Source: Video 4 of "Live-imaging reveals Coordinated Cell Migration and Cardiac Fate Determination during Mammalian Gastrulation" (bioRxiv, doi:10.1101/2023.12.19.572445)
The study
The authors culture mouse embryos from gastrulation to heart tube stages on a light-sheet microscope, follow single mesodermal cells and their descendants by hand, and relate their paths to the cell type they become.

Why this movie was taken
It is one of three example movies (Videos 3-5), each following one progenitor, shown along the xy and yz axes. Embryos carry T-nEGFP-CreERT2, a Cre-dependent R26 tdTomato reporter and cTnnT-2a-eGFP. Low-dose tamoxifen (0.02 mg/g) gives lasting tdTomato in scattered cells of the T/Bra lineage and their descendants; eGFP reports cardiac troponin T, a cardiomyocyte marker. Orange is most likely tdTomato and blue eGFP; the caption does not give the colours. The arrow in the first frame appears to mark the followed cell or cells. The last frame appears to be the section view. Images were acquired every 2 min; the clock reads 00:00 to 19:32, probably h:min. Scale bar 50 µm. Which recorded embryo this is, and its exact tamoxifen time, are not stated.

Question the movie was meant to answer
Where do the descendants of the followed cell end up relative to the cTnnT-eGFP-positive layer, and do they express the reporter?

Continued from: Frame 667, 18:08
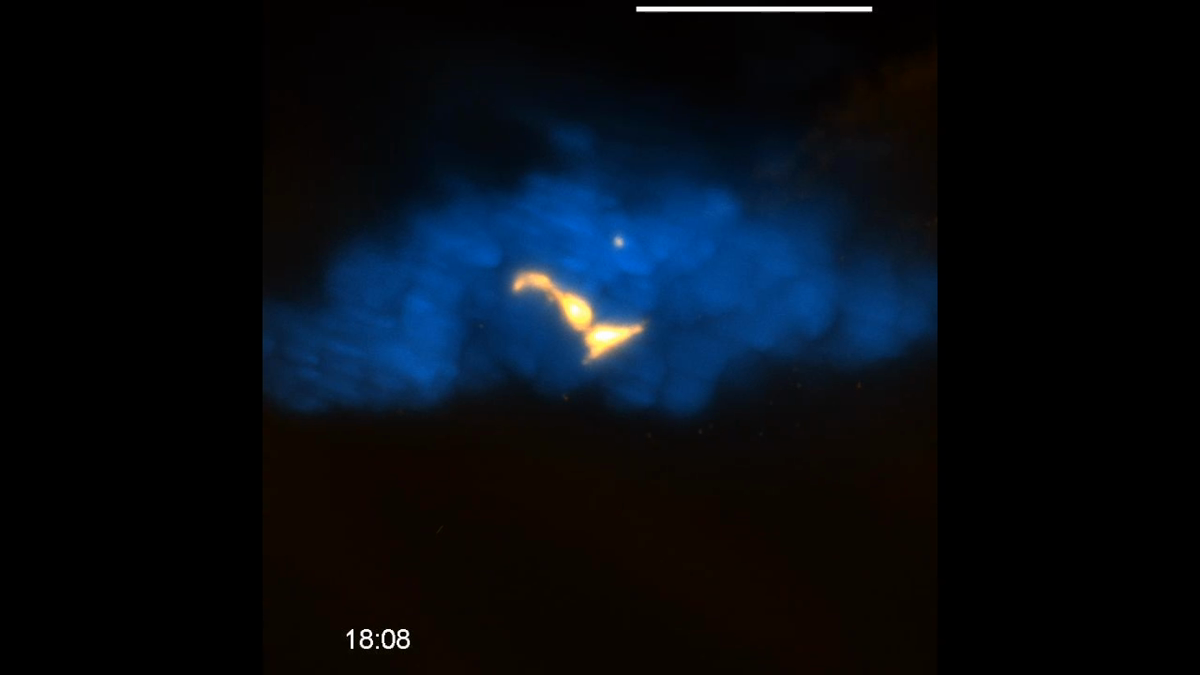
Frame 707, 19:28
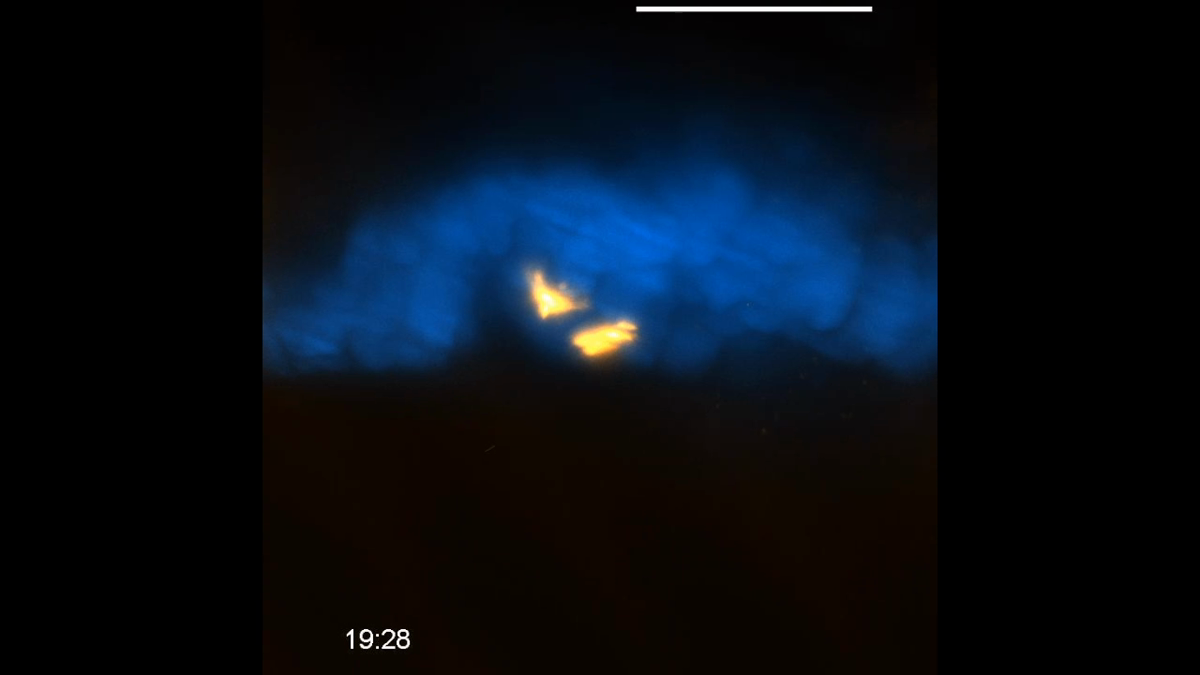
The upper daughter repeats the lineage's stepwise crawl and detaches from its sister. Its hooked process straightens by 18:36, then shortens and thickens. By 19:00 it has merged with the body into a broad, angular cell, and a gap opens between the sisters. The body moves about 6 µm towards the former front while the tip stays roughly in place, so the front probably gripped and rear contraction drew the cytoplasm forward. A ragged tail pointing back at the sister fades by 19:28, as a retracting rear would.

The lower daughter, which the view keeps central, forks on its contact-free side around 18:48, then thickens into a compact form. Their centres go from about 9 to 14 µm apart, so the junction at 18:08 was transient and is weak evidence for an endocardial network.

The cTnnT-eGFP sheet arches more clearly. Its lower edge moves some 7-8 µm towards the lower daughter, more than the 3-5 µm by which the sheet's interior shifts, so the margin probably folds or retracts as well as sliding past the cells, though tilt could contribute. Neither daughter shows eGFP that stands out from the sheet behind or around it.

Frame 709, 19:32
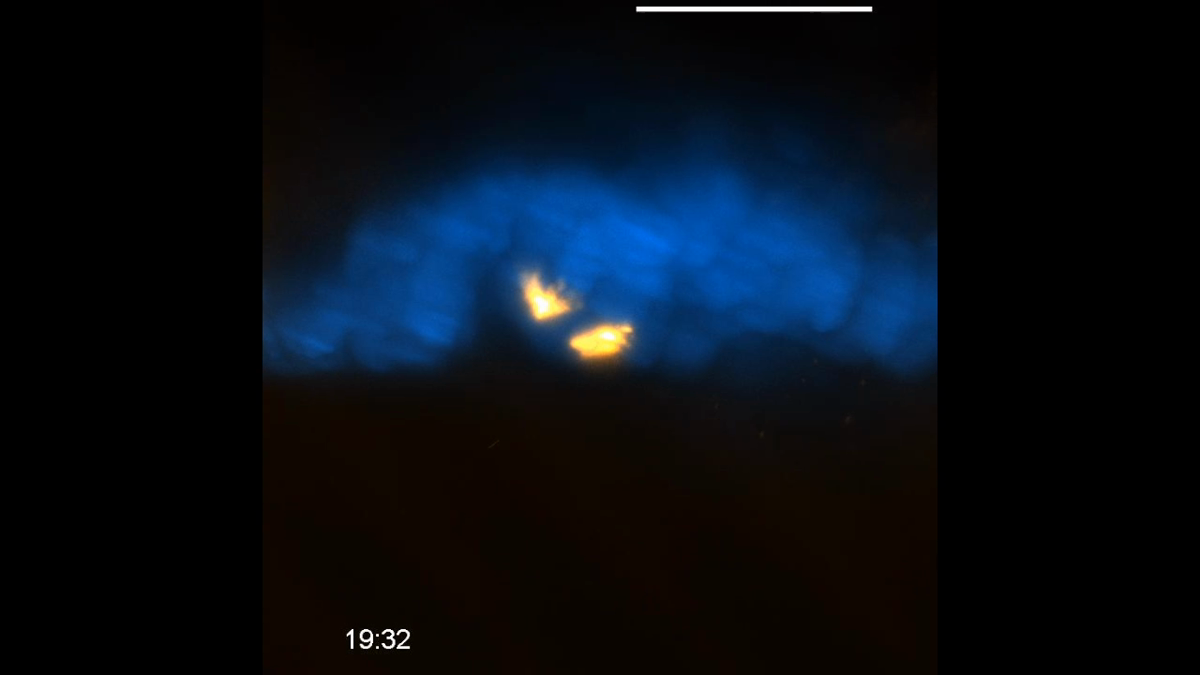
The two remaining daughters stay separate and barely change over these 4 min, so the lineage ends this stretch as two non-adhering sisters about 14-15 µm apart. The upper one keeps its angular body but becomes more V-shaped, with a deeper notch and short ragged projections on the edge facing the cTnnT-eGFP sheet. That fits continued small-scale protrusion and retraction. Both cells shift by only about 1-1.5 µm, too little to call migration.

The troponin-positive sheet remains arched. The daughters lie in its dimmer concavity, the upper one beside a gap with almost no eGFP and the lower one within a few micrometres of the sheet's edge. The eGFP over them is about as strong as in the sheet next to them and shows no cell-shaped rise or hole, so overlap with cardiomyocytes could account for it and the reporter alone does not decide their fate. Their position, sliding and slender, changeable shapes fit the endocardial identity given in the clip's title, and from other work early endocardium lies between the cardiomyocytes and the endoderm (PMC5731822). This is still a face-on view, so their layer is unresolved, and the sister lost earlier leaves part of the lineage unaccounted for.

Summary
Mesoderm cells crawl, divide and settle beside a forming heart muscle layer. Inherited tdTomato marks one lineage, titled an endocardium progenitor by the authors, and cTnnT-eGFP reports cardiomyocyte differentiation. From 00:00 to 02:40 the followed cell repeatedly extended and withdrew protrusions, making and losing contact with a labelled neighbour. It rounded and divided between 03:08 and 03:12. One daughter mingled with the neighbour, which itself divided by 03:48, and its identity was lost; the other stays distinct in every image and is the one followed. It became multipolar by 06:48 as its surroundings passed it by about 18 µm in an hour, reached about 35 µm at 08:28, compacted, and divided at 09:24-09:28. Meanwhile, faint eGFP patches from about 08:30 grew into a band by 11:52 and a continuous sheet by 13:56. One daughter extended over this sheet, shifted its cytoplasm into an anchored front by 15:52, and probably divided at 16:24. The other, joined to it by a fine strand until about 12:44, was lost from the viewed depth by 15:40. At 19:32 two separate cells lay in the concavity of an arched troponin-positive sheet.

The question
The movie answers this partly. The two descendants still visible at 19:32 lie at the inner curve and lower margin of the cTnnT-eGFP sheet, overlapping it in projection. No cell-shaped eGFP signal stands out in them, but the eGFP over them is about as strong as in the adjacent sheet, so their own expression can be neither shown nor excluded. In the companion myocyte clip the labelled cells also end with eGFP close to that of their surroundings, so this comparison does not separate the fates. The endocardial identity rests on the authors' title; position, changeable slender shape and sliding of 4-8 µm relative to the sheet between 16:52 and 19:28 fit it without proving it. The view is face-on to the last frame and, unlike the other two example clips, has no yz panel, so it cannot show whether the cells lie beneath, above or within the sheet. Two branches were not followed to the end.

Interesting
1. The lineage moves in steps: a front anchors, then the body empties into it (15:28-15:52, again 18:08-19:00). In the first step the centre of view passes from body to foot, as if the tracked cell centre, perhaps the nucleus, crossed. This could suit passage through tight spaces. Confidence is moderate, since depth changes alter outlines. Nuclear and F-actin reporters, with myosin inhibition, would test it.

2. Divisions at about 03:10, 09:26 and 16:24 give cycles of about 6.3 and 7 h, continuing while neighbours differentiate. Confidence is fairly high for the first interval, whose track is unbroken, and moderate for the second, whose last division lacks full rounding. A FUCCI or histone reporter in many tracked lineages would test it.

3. The followed cells part from labelled neighbours (06:08-06:48) and slide relative to the sheet, perhaps through weak adhesion between layers. The view is centred on the followed cell throughout, so only relative movement is known: the cell may crawl or its surroundings may flow. Single-cell crawling would fit earlier work in which mouse mesoderm migrates as individual cells rather than as a sheet (PMC3704669). Confidence is low to moderate. Drift-corrected three-dimensional tracking of both layers, with cadherin and fibronectin staining, would test it.

